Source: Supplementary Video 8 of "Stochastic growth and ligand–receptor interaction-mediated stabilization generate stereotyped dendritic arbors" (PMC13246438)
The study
The authors film the branched dendrites of PVD, a sensory neuron of the nematode Caenorhabditis elegans, in living worms and test what the dendrite receptor DMA-1 and its extracellular ligands do in branch behaviour. SAX-7 (the worm L1CAM) is one of these ligands, a transmembrane protein on skin cells.

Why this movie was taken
It is one of a set comparing wild type with receptor and ligand mutants at the L3 and L4 larval stages. This one is a sax-7(null) mutant, which lacks SAX-7, at L4. Single greyscale panel; white is a fluorescent marker showing PVD (the exact marker is not stated for this video). The worm is anaesthetised with levamisole. By the methods, each frame is a maximum projection of 12 planes 0.75 µm apart, taken every 90 s on a spinning disk microscope. The printed clock (min:s) runs from 00:00 to 99:00 over 67 frames. Scale bar 5 µm. Anterior is probably left and ventral down, as in the paper's figures.

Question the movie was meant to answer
How do the PVD dendrite branches behave over time in an L4 animal without SAX-7?

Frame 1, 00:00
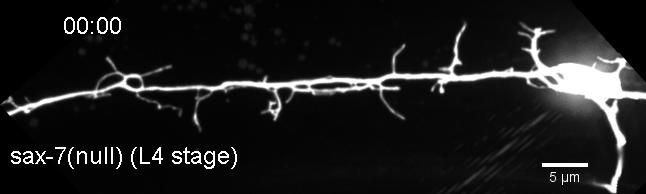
PVD is a touch- and cold-sensing neuron lying between the skin and the body wall. Its cell body sits at the posterior end of this view, a primary dendrite runs anteriorly along the flank, and the thick process heading ventrally is probably the axon. In wild type, secondary branches climb dorsally and ventrally, turn into tertiary branches along the muscle border, then send out quaternary branches, building repeated candelabra called menorahs. From other work, skin SAX-7 and MNR-1, with muscle-derived LECT-2, bind DMA-1 on the dendrite and stabilise branches along SAX-7-rich stripes, while DMA-1 that cannot bind these ligands still drives disordered outgrowth (PMC12680191). This animal lacks SAX-7, so the film asks whether branches still grow, and whether they can persist, when DMA-1 lacks this partner.

At L4, when menorahs should be well developed, this neuron has none in view. The primary dendrite is intact, but it carries only sparse, curved branches that reach no more than about 6 µm, short of the roughly 7 µm at which tertiary branches run in the set's wild-type recording. Some strands run beside the primary dendrite or loop back onto it, and the branch near the soma ends in a small tuft. Outgrowth has therefore occurred without ordered guidance; a single frame cannot show whether these branches are growing, retracting or stalled.

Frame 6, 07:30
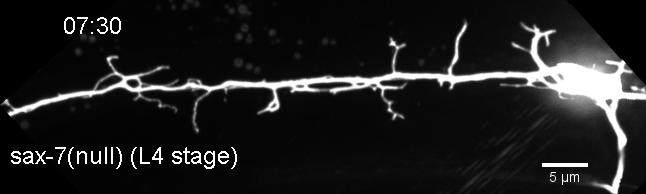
PVD's short branches are not stalled: their tips keep sprouting, turning and withdrawing while the primary dendrite and most branch shafts stay in place. On the middle dorsal branch, the single tip kinks and then forks. The curved ventral branch nearly opposite also gains side twigs, but ends no farther from the primary dendrite. In the tuft by the soma, a twig about 1 µm long appears between 04:30 and 06:00, and a fine protrusion emerges beneath the soma by 04:30. Loss occurs alongside this: the tangled ventral branch simplifies to a hook, and small twigs at the base of the tall dorsal branch shrink.

Changes within one or two 90 s frames fit local actin assembly and disassembly, though actin is not labelled here. Branch initiation evidently continues without SAX-7. Probably the tips lack a substrate cue that would give growth a consistent direction; over these few minutes, remodelling brings little net outward extension and no tertiary line.

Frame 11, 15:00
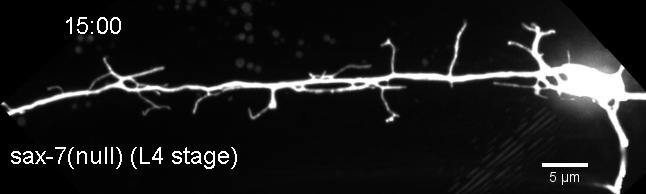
Growth and withdrawal run side by side on PVD, so turnover again yields little net reach. Between 10:30 and 13:30 a new dorsal branch sprouts from the middle of the primary dendrite and reaches about 4 µm, then barely advances. It runs obliquely, almost alongside its parent. The soma itself puts out a thin, filopodium-like protrusion, about 2 µm long when it first appears at 10:30, which is already shortening by 15:00. The ventral hook opens and gains a longer tip.

Losses are just as quick: the curved ventral branch anterior to that hook shortens by roughly 2 µm, the fork on the middle dorsal branch resolves into a bent tip, and the tuft's downward twig is gone by 10:30. The tall dorsal branch hardly changes.

Without SAX-7, then, extension can still exceed 1 µm per minute. The deficit is more likely in directing or stabilising new growth, perhaps through weak DMA-1 engagement at the tips, though neither receptor nor adhesion is visible here.

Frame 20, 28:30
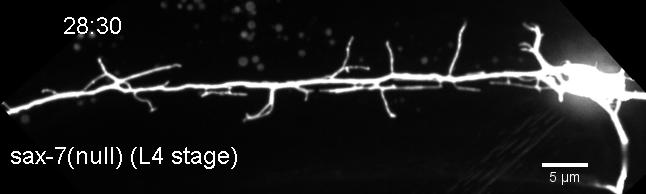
PVD keeps building branches in bursts, but much of the new growth runs along the primary dendrite instead of away from it. From the base of the tall dorsal branch, a sprout seen at 19:30 grows anteriorly just ventral to the primary dendrite, by nearly 4 µm, until at 24:00 it meets the tip of an older strand pointing toward it. The two then read as one line, and neither retracts by 28:30. A second arm leaves the same base and grows posteriorly from 21:00. The curved branch anterior to the hook loses its ventral tip while a longitudinal strand grows posteriorly beside it. Probably, without SAX-7 stripes to follow, tips track whatever surface lies nearby; a projection cannot show whether they touch each other or the primary dendrite.

Dorsal growth remains possible. The oblique branch, idle for over 10 minutes, buds at its bend by 27:00, then adds about 2.5 µm within 90 s. An anterior dorsal branch instead overshoots to a curled tip at 18:00 and partly withdraws. The middle dorsal branch loses its fork, hooks and straightens, and the tuft thins. So far, tip exploration leaves no tertiary line.

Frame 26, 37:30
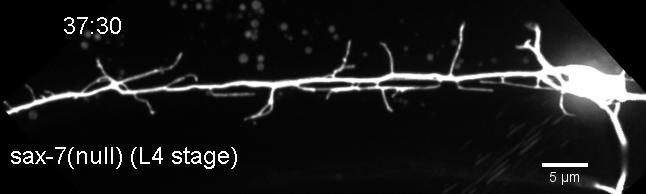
Without SAX-7, PVD still starts branches and extends them for several minutes at a time, but their headings vary. The ventral stub on the soma, about 1 µm long until 31:30, reaches roughly 3 µm by 37:30 and curls posteriorly, while two dorsal soma filopodia vanish by 34:30. Just ventral to the primary dendrite, the line formed where two strands met holds its length but sprouts side twigs from 30:00; one reaches about 1.5 µm ventrally by 34:30 and is gone by 37:30. Farther anterior, a stub on the dorsal side of the primary dendrite extends from 33:00 to about 4 µm, nearly parallel to its parent, with its tip curling back toward it.

Direction is not fixed: the long anterior dorsal branch pulls back slightly, then turns dorsally from 34:30. The oblique branch keeps its newer dorsal arm as its older arm shrinks by over 1 µm, and the middle dorsal branch shortens, then regrows bent anteriorly.

The tips' growth machinery probably works, while guidance is missing. In other PVD work, sister branches that meet retract (PMC6605669); here the joined strands persist, but a projection cannot establish contact.

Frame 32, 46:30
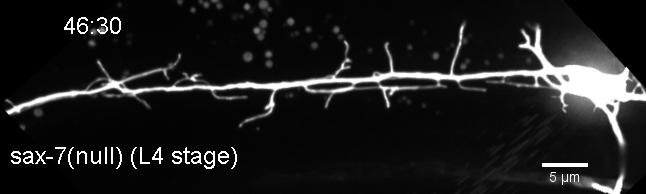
PVD combines one fast run along the primary dendrite with many short side twigs on existing branches, some gone within minutes, while its main shafts hold. From the base of the anterior ventral branch, a strand extends anteriorly from under 2 to about 4.5 µm between 40:30 and 42:00, hugging the primary dendrite, then shortens to just over 3 µm by 46:30. At the soma, the curled ventral stub pulls back from about 3 to 2 µm as side twigs sprout along it from 43:30. A separate filopodium emerges near the axon base at 42:00, reaches about 1 µm by 43:30, then slightly shortens. A twig on the stalk of the tuft appears at 40:30 and is gone by 45:00.

Along the primary dendrite, the low arched anterior branch sprouts several twigs from 43:30, and the long anterior dorsal branch forks near its tip by 45:00. The ventral hook extends anteriorly, and a ventral spur on a strand beside the primary dendrite lengthens. Two tiny dorsal twigs farthest anterior are lost by 40:30.

Sprouting from the soma and shafts, as well as tips, suggests initiation is widespread without SAX-7. Probably few sprouts gain enough adhesion or actin support to become lasting, directed branches; no tertiary line has formed.

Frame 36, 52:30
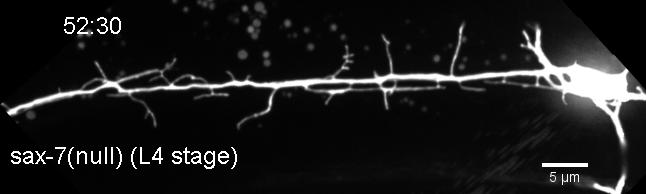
PVD continues to trade one branch for another, with little net gain. The short strand ventral to the anterior primary dendrite shows this most clearly: its posterior arm shrinks steadily from nearly 4 to about 2 µm, and between 49:30 and 51:00 a 2 µm arm emerges in the opposite direction, making a T that still runs along the primary dendrite. The two arms may compete for actin or membrane, but independent tip behaviour would look the same.

Initiation also continues on the primary dendrite itself, which puts out one dorsal twig by 51:00 and a second beside it by 52:30. The anterior ventral branch gains about 2 µm after 49:30, and the oblique branch grows a comb of side twigs. Meanwhile the arched branch loses its recent twigs, the ventral hook resorbs its spur, and the soma stub shortens further.

Loss of these minutes-old sprouts supports poor stabilisation. From other work, DMA-1 without bound ligand drives outgrowth but cannot stabilise it (PMC12680191), which probably explains why starts are plentiful and survivors few.

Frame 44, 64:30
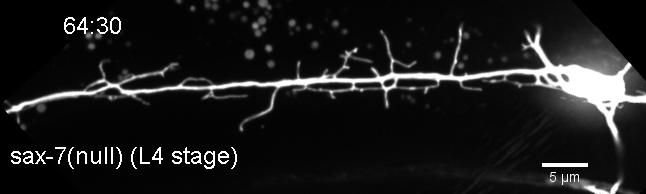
Without SAX-7, PVD can lose and rebuild the same branch within minutes. The anterior ventral branch falls from about 4.3 to 3 µm by 55:30, returns to its earlier length by 61:30, then drops to about 2 µm by 64:30. The paired twigs on the primary dendrite are gone by 58:30, and the soma loses its ventral stub and dorsal filopodium between 54:00 and 57:00. By 60:00 a much thinner process, about 4 µm long, runs anteriorly from the axon base along the soma; it is shorter and fainter by 64:30.

Dorsal growth resumes by 63:00, with a fresh twig on the primary dendrite and posterior arms on two neighbouring branches, the oblique and middle dorsal ones; the oblique branch's arm replaces much of its comb. Both arms reach roughly 2.5 µm by 64:30. These turns resemble tertiary branching, but they lie only about 2 µm from the primary dendrite, against roughly 7 µm for tertiary branches in the set's wild-type recording, and form no shared line. Turning probably does not require SAX-7, whereas placement and alignment do.

The T's posterior arm regrows by over 2 µm between 54:00 and 55:30 while its anterior arm shortens slightly. The arms again change in opposite directions, which fits a shared supply without proving one.

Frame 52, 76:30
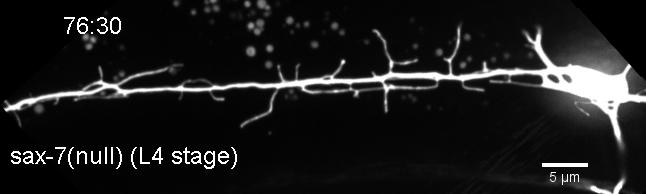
PVD loses one of its two new tertiary-like turns and keeps the other, so without SAX-7 a turned arm's survival looks like a matter of local chance. The oblique branch, which had carried the comb, draws in its posterior arm from about 2 µm at 67:30 to 1 µm at 70:30 and is a single straight shaft by 73:30. Its posterior neighbour keeps an arm of about 2.5 µm throughout. Some adhesion or cytoskeletal support probably remains, but too patchily to build a shared line.

A long-lived branch is lost too: the anterior ventral branch, present since the first frame, is a stub by 67:30 and gone by 72:00. The T loses its anterior arm between 69:00 and 70:30, and its posterior arm shrinks from about 3.5 µm at 72:00 to a short hook.

Sprouting continues. The dorsal twig seen at 63:00 persists and a second, about 2 µm long, joins it anteriorly by 75:00. The long-stable tall branch gains a short side twig near its base from 72:00. At the soma, the thin process from the axon base shortens until 72:00, then reappears by 75:00 as a hairpin, its tip heading back posteriorly and ventrally. This is probably renewed growth in a new direction, though a folding process could look similar.

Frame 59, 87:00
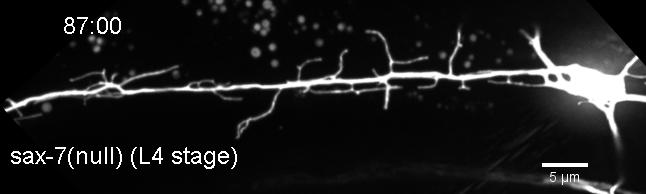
PVD now shifts growth toward arms that turn along the body axis, so without SAX-7 turning recurs and some turns survive. The dorsal twig first seen at 63:00 lengthens and bends by 79:30, and its posterior arm is about 2.5 µm by 87:00, while its anterior sibling disappears. The posterior arm noted earlier as surviving lengthens to nearly 4 µm, and far anteriorly a dorsal twig grows an anterior-pointing arm by 84:00. These arms remain separate and join no tertiary line; probably residual adhesion or outgrowth driven by ligand-free DMA-1 supports each locally.

The two strands that met ventral to the primary dendrite at 24:00 part again. At 81:00 a gap opens close to where they joined, and it reaches about 1.7 µm by 87:00 as both tips draw back. They had probably met without merging, although a break in a fused strand could look similar.

At the soma, the hairpin loses its distal limb from 79:30, leaving a bead-like stub by 84:00. Its bend stays put as the tip withdraws, favouring a growing tip that turned over a folding process. Elsewhere, the strand below the tall branch loses most of its posterior arm, while the tip of the branch that began as the ventral hook thickens, then splits or loops as it gains about 1 µm. Gain and loss thus still coexist.

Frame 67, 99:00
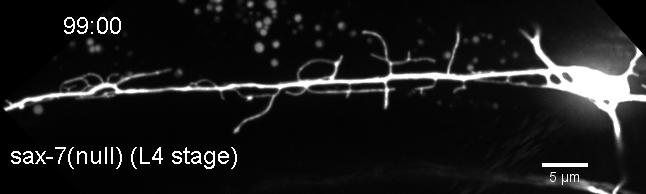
PVD now shows its closest approach to menorah-like structure, yet without SAX-7 it remains local. The long-surviving posterior arm reaches nearly 5 µm and gains a dorsal side twig by 91:30, and from 96:00 an opposite arm grows anteriorly to about 2 µm. The result is a T with a quaternary-like twig, but only about 1.5 to 2 µm from the primary dendrite, far inside the normal tertiary position.

Several tips also meet sister branches. The dorsal twig first seen at 63:00 extends its posterior arm until, by 91:30, it arches onto the oblique branch, and the arch persists to 99:00. Far anteriorly, the anterior-pointing arm curls back onto the primary dendrite by 90:00. A new ventral strand leaves the primary dendrite and runs posteriorly, about 3 µm long at 94:30, reaching the former hook's shaft by 97:30. In wild type, neighbouring tertiary branches keep gaps (PMC4811766), so self-avoidance may be weakened. Yet the two parted strands approach within about 0.5 µm at 90:00 and then separate to nearly 2 µm, as self-avoidance would predict, and a projection cannot tell contact from crossing.

Loss continues. The soma's stub is gone by 91:30, the former hook's loop narrows to a single point, and the strand that was the T's posterior arm withdraws to a short twig from 93:00. PVD thus initiates, extends, turns and rebranches over 99 minutes, but forms no continuous tertiary line. Probably ligand-free DMA-1 sustains outgrowth (PMC12680191), while SAX-7 is needed to place and stabilise it.

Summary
PVD normally builds menorahs as its receptor DMA-1 binds skin ligands, SAX-7 among them. From other work, bound DMA-1 stabilises branches along ligand tracts, whereas DMA-1 that cannot bind ligand still drives disordered outgrowth (PMC12680191). In this SAX-7-lacking L4 animal, the primary dendrite and a few shafts, notably the tall dorsal branch, lasted all 99 minutes, while finer branches turned over within minutes.

Twigs sprouted from tips, shafts, primary dendrite and soma. Between 10:30 and 13:30 an oblique branch reached about 4 µm, then nearly stalled. From 19:30 a strand grew anteriorly beside the primary dendrite and met another at 24:00; the two parted again at 81:00. Gains were often cancelled: the anterior ventral branch advanced about 2 µm after 49:30, shrank, regrew by 61:30, and was gone by 72:00. From 63:00 some branches turned along the body axis. One turned arm survived to 99:00, reaching nearly 5 µm with a side twig and, from 96:00, an opposite arm; another arched onto its neighbour by 91:30. These turns lay within a few micrometres of the primary dendrite and no continuous tertiary line formed. Probably growth machinery works, while positioning and stabilisation are poor.

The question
Without SAX-7, PVD branches remain highly dynamic: they initiate, extend, turn, fork and retract throughout, but gain little net reach and never align into menorahs. The movie answers this clearly for one neuron in one animal. The frames at 00:00, 28:30, 46:30, 76:30 and 99:00 show the same sparse, short arbor with differently arranged branches; 49:30 to 72:00 shows gain, loss, regrowth and final loss of one branch, and 63:00 to 99:00 shows selective survival of turned arms.

It answers only partly what SAX-7 contributes. In the companion recording of a dma-1(null) neuron at L4, the share of branch length gained or lost over the same intervals is about four to six times smaller. That fits turnover here being driven by DMA-1 that lacks SAX-7, though each genotype is one recording. Whether growth, retraction or lifetime differs from wild type still needs counts over many animals. DMA-1, adhesion and actin are not visible, so reduced stabilisation is an inference.

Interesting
1. Two strands meet at 24:00 and stay joined in projection for almost an hour, and an arch meets a neighbouring branch from 91:30 to 99:00. Self-avoidance may be weakened, or branches may cross at different depths. Against weakening, the parted strands come within about 0.5 µm at 90:00 and then separate. Confidence is low, because a projection cannot establish contact. Test with higher axial resolution or electron microscopy, and score retraction after confirmed contacts against wild type.

2. The soma and axon base repeatedly send out transient processes (10:30, 31:30 to 57:00, 60:00 to 90:00). Protrusive activity may be less confined to dendrites, though wild type may do this too. The protrusions are certain, their link to SAX-7 is not. Test by counting them in wild type and *sax-7; dma-1* doubles, with labelled actin and DMA-1.

3. Some shafts and one turned arm persist while neighbours vanish. Microtubules or other adhesion could support them; residual MNR-1/LECT-2 signalling is less likely, because the three ligands act as one complex and losing any abolishes menorahs. Persistence is clear, its cause is a guess. Test with microtubule markers, ligand double mutants and SAX-7 re-expressed in skin.

